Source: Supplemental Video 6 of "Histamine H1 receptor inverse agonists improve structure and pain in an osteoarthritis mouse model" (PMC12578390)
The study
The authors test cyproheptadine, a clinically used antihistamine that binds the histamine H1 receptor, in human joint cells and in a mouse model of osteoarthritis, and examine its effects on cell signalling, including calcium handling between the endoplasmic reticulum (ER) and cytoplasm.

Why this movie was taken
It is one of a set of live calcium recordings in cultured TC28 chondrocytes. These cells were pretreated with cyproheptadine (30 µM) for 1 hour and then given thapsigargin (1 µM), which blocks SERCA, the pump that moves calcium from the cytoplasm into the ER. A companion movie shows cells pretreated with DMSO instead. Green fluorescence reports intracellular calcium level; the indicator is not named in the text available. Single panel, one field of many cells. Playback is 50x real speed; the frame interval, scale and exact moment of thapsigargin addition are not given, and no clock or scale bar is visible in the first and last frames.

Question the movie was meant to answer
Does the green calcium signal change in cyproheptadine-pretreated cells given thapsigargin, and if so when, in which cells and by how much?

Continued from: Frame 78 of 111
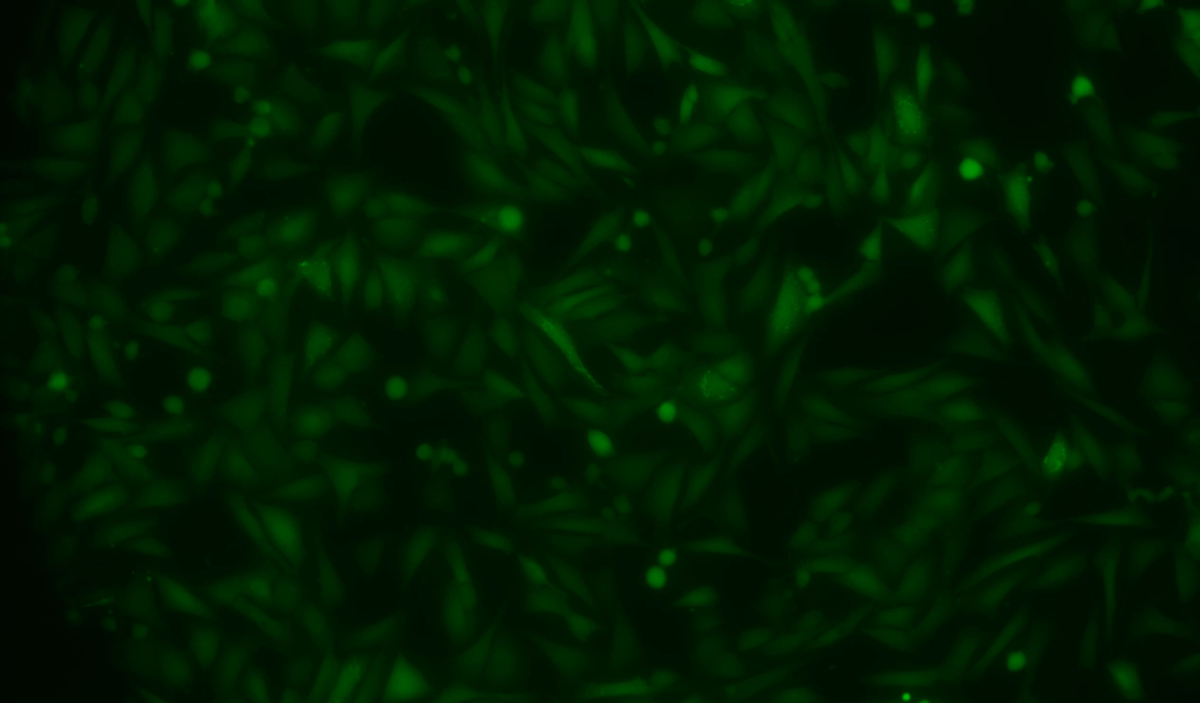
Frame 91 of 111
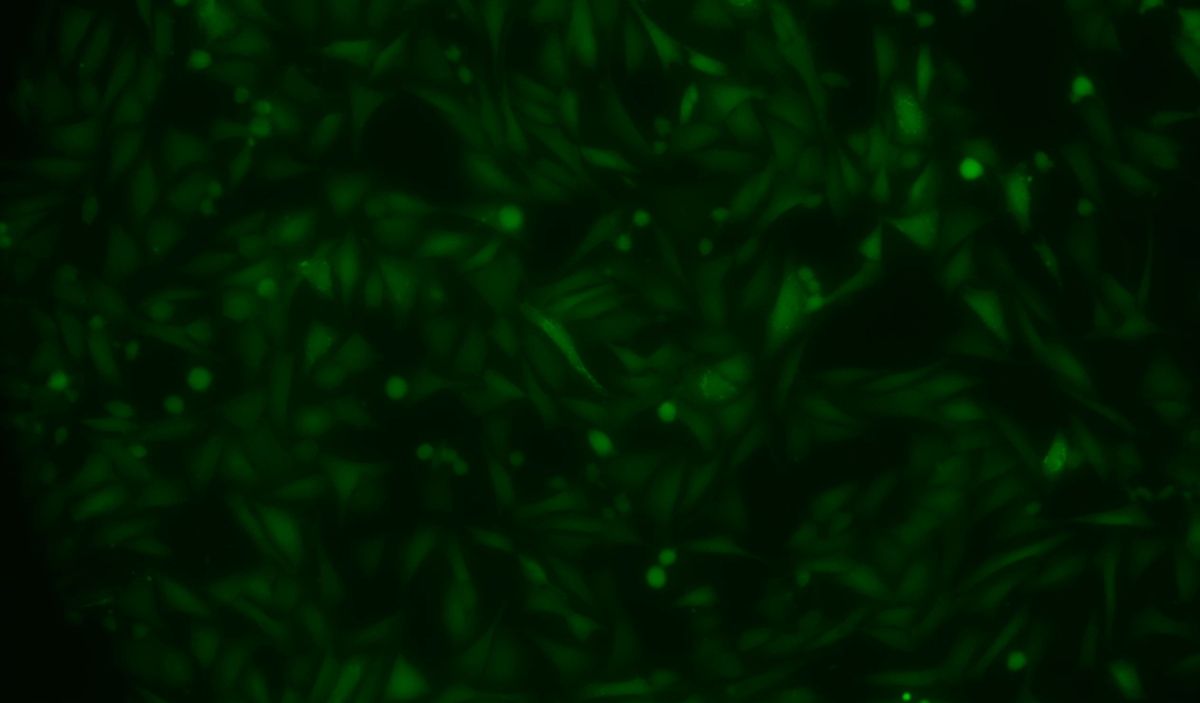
The chondrocytes return to about their starting calcium signal. The typical spread cell crosses its baseline in this interval, and nine in ten are still falling, at a gradually slowing rate. Much of what remains of the decline could now be indicator fading, because the vehicle-only companion also sits about a tenth below its start by this stage.

Recovery without a working SERCA would mean that the ER has little left to leak and that extrusion copes with whatever enters from outside. Equally, the pump may not be fully blocked; the cytoplasmic signal cannot say which.

Roughly one cell in five still stands at least 20% above baseline. The second grainy cell and the spread cell at the gap's edge stay high, and the lone rounded cell beyond the gap holds its raised signal, while the rounded cluster beside the gap has largely faded. The recovering cells keep their spread outlines, so their fall does not look like widespread death or dye loss.

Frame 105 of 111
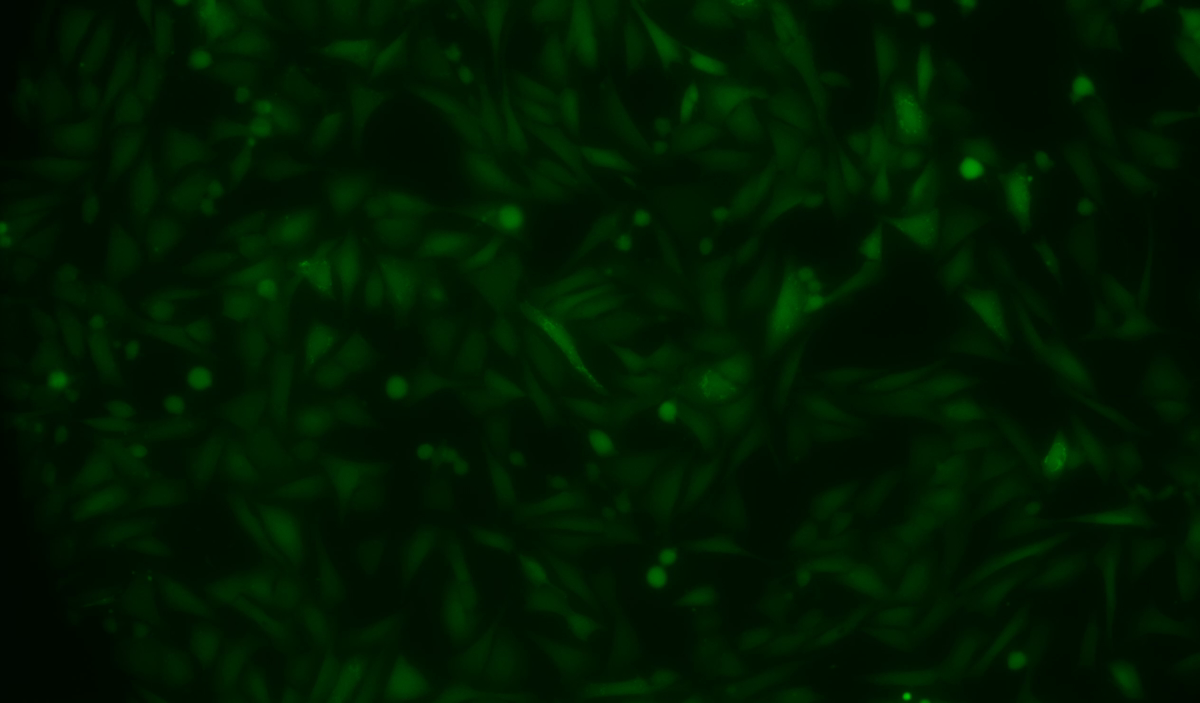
The chondrocytes have brought cytoplasmic calcium back to rest. The typical spread cell now sits slightly below its baseline, by up to about a tenth, which matches the fading seen in the vehicle-only companion and needs no fall in calcium. The decline is slowing, with no late ramp or flash.

About one cell in ten remains at least 20% above baseline, many of them around the gap. Another of these, a spread cell next to the lone rounded cell, becomes speckled here while its signal stays high. Speckling has thus appeared in several cells whose calcium signal stays high, which supports a link with prolonged loading, though indicator moving into organelles would look the same.

At an assumed 10 to 30 frames per second, the movie spans roughly three to nine minutes, so the rise and recovery fit within a few minutes. A brief, small transient could mean a store partly emptied during the hour in cyproheptadine, a slower leak, or weak store-operated entry. An ER calcium sensor, or ionomycin in calcium-free medium, could separate these.

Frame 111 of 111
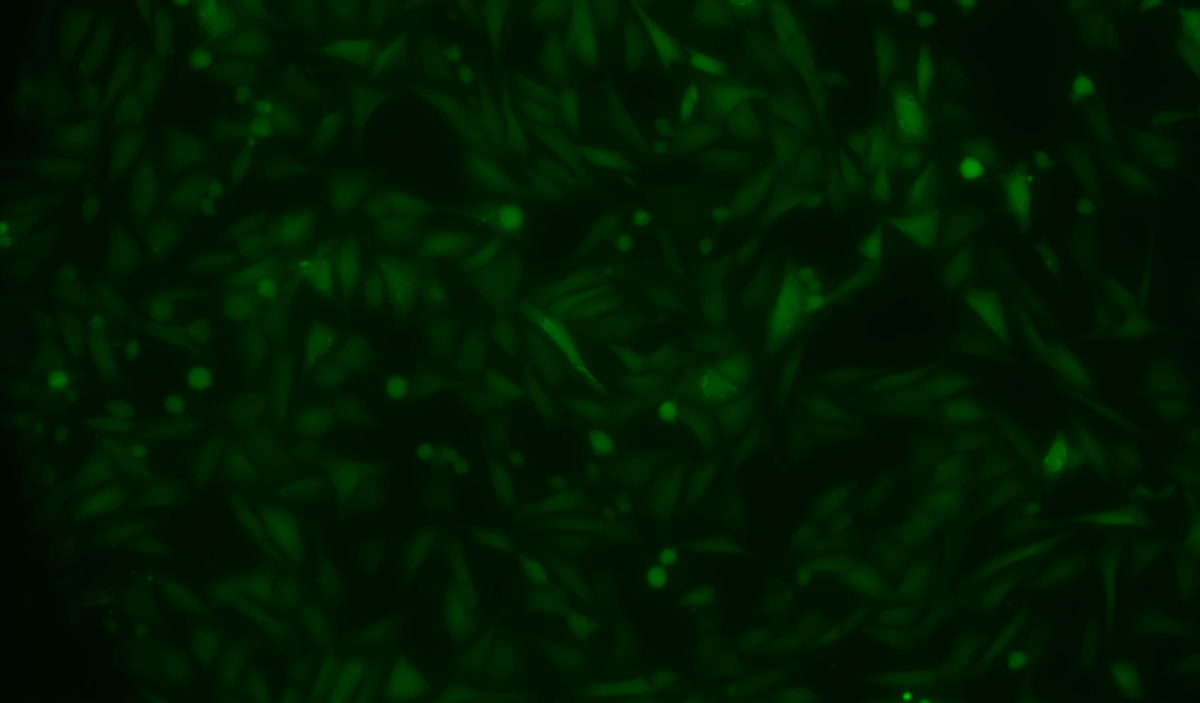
The chondrocytes finish with most of the sheet back at its resting calcium signal, and the last decline is down to a couple of percent. About one cell in ten still stands 20% or more above baseline, and the speckled cells keep their spots.

For the movie's question, the signal does change: most cells make a slow rise of roughly a quarter to a third and then recover. In the companion with DMSO pretreatment, thapsigargin lifts the signal to about 2.5 to 3.5 times baseline and much of the gain remains at the end. Cyproheptadine-pretreated cells thus respond far less and recover sooner, as expected if they hold less ER calcium or admit less from outside, although each condition is one recording.

A drained store is plausible because cyproheptadine alone raises calcium transiently in another companion. H1 block may contribute, since the pretreated cells ignore histamine, and cyproheptadine is an inverse agonist there (PMC12578381). But 30 µM far exceeds the 10 nM that acts on human platelets through a serotonin receptor (PMC3900701), so testing H1-deficient cells would help.

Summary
TC28 chondrocytes keep cytoplasmic calcium low by extrusion across the plasma membrane and SERCA uptake into the ER. Blocking SERCA with thapsigargin exposes the ER leak (PMC10083479), and store depletion can then open calcium entry channels.

After a near-flat baseline, most cells begin a slow calcium rise between frames 18 and 20. It steepens to about frame 26, peaks near frames 36 to 40 and falls back to the starting level between frames 78 and 105. There is no flash or wave, and onsets are nearly shared while sizes differ widely. This fits a common drug trigger acting on each cell's own ER leak, with calcium then cleared across the plasma membrane. Bleaching explains only the last tenth or so of the decline, judging by the vehicle-only companion. A few cells become speckled, one from about frame 29 and another from about frame 50, and stay bright. At an assumed 10 to 30 frames per second, the movie spans roughly three to nine minutes.

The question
Yes, the signal changes. The typical cell rises by roughly a quarter to a third, depending on how background is removed; about three in four gain more than 20%, and one in three more than 50%. Cells around the gap respond most, and those toward the dark margin of the field least.

The DMSO companion rises to about 2.5 to 3.5 times baseline, peaks near frame 50 and stays well raised at the end. Pretreated cells therefore respond several-fold less and recover sooner. Drug addition is unmarked, but histamine responses in the companion begin at frame 13, so a shared protocol would put it just before. One recording per condition cannot give the variation between cultures, and the indicator is uncalibrated.

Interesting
1. Cyproheptadine alone raises calcium in its companion, by about 40 to 50% with a peak near frame 32, and the signal then falls back. An hour of pretreatment may therefore leave a partly drained ER, which would explain a small thapsigargin rise. Less store-operated entry is the main alternative. Moderate confidence; test with an ER calcium sensor, and with thapsigargin in calcium-free medium followed by calcium re-addition.

2. Pretreated cells do not respond to histamine in the companion, whereas DMSO cells rise about fourfold, so H1 is blocked. This does not show that H1 causes the smaller thapsigargin response. Related cationic antihistamines release lysosomal calcium (PMC9989825), and 30 µM cyproheptadine might too. Low confidence; test H1-deficient cells, lower doses and other H1 inverse agonists.

3. About one cell in ten, many around the gap, stays at least 20% above baseline at the end, and some of these turn speckled. They may have sustained entry, weak extrusion or early damage, with calcium or indicator gathering in organelles. I am confident of the lasting signal, not its cause; test with a ratiometric indicator, organelle markers and a viability dye.

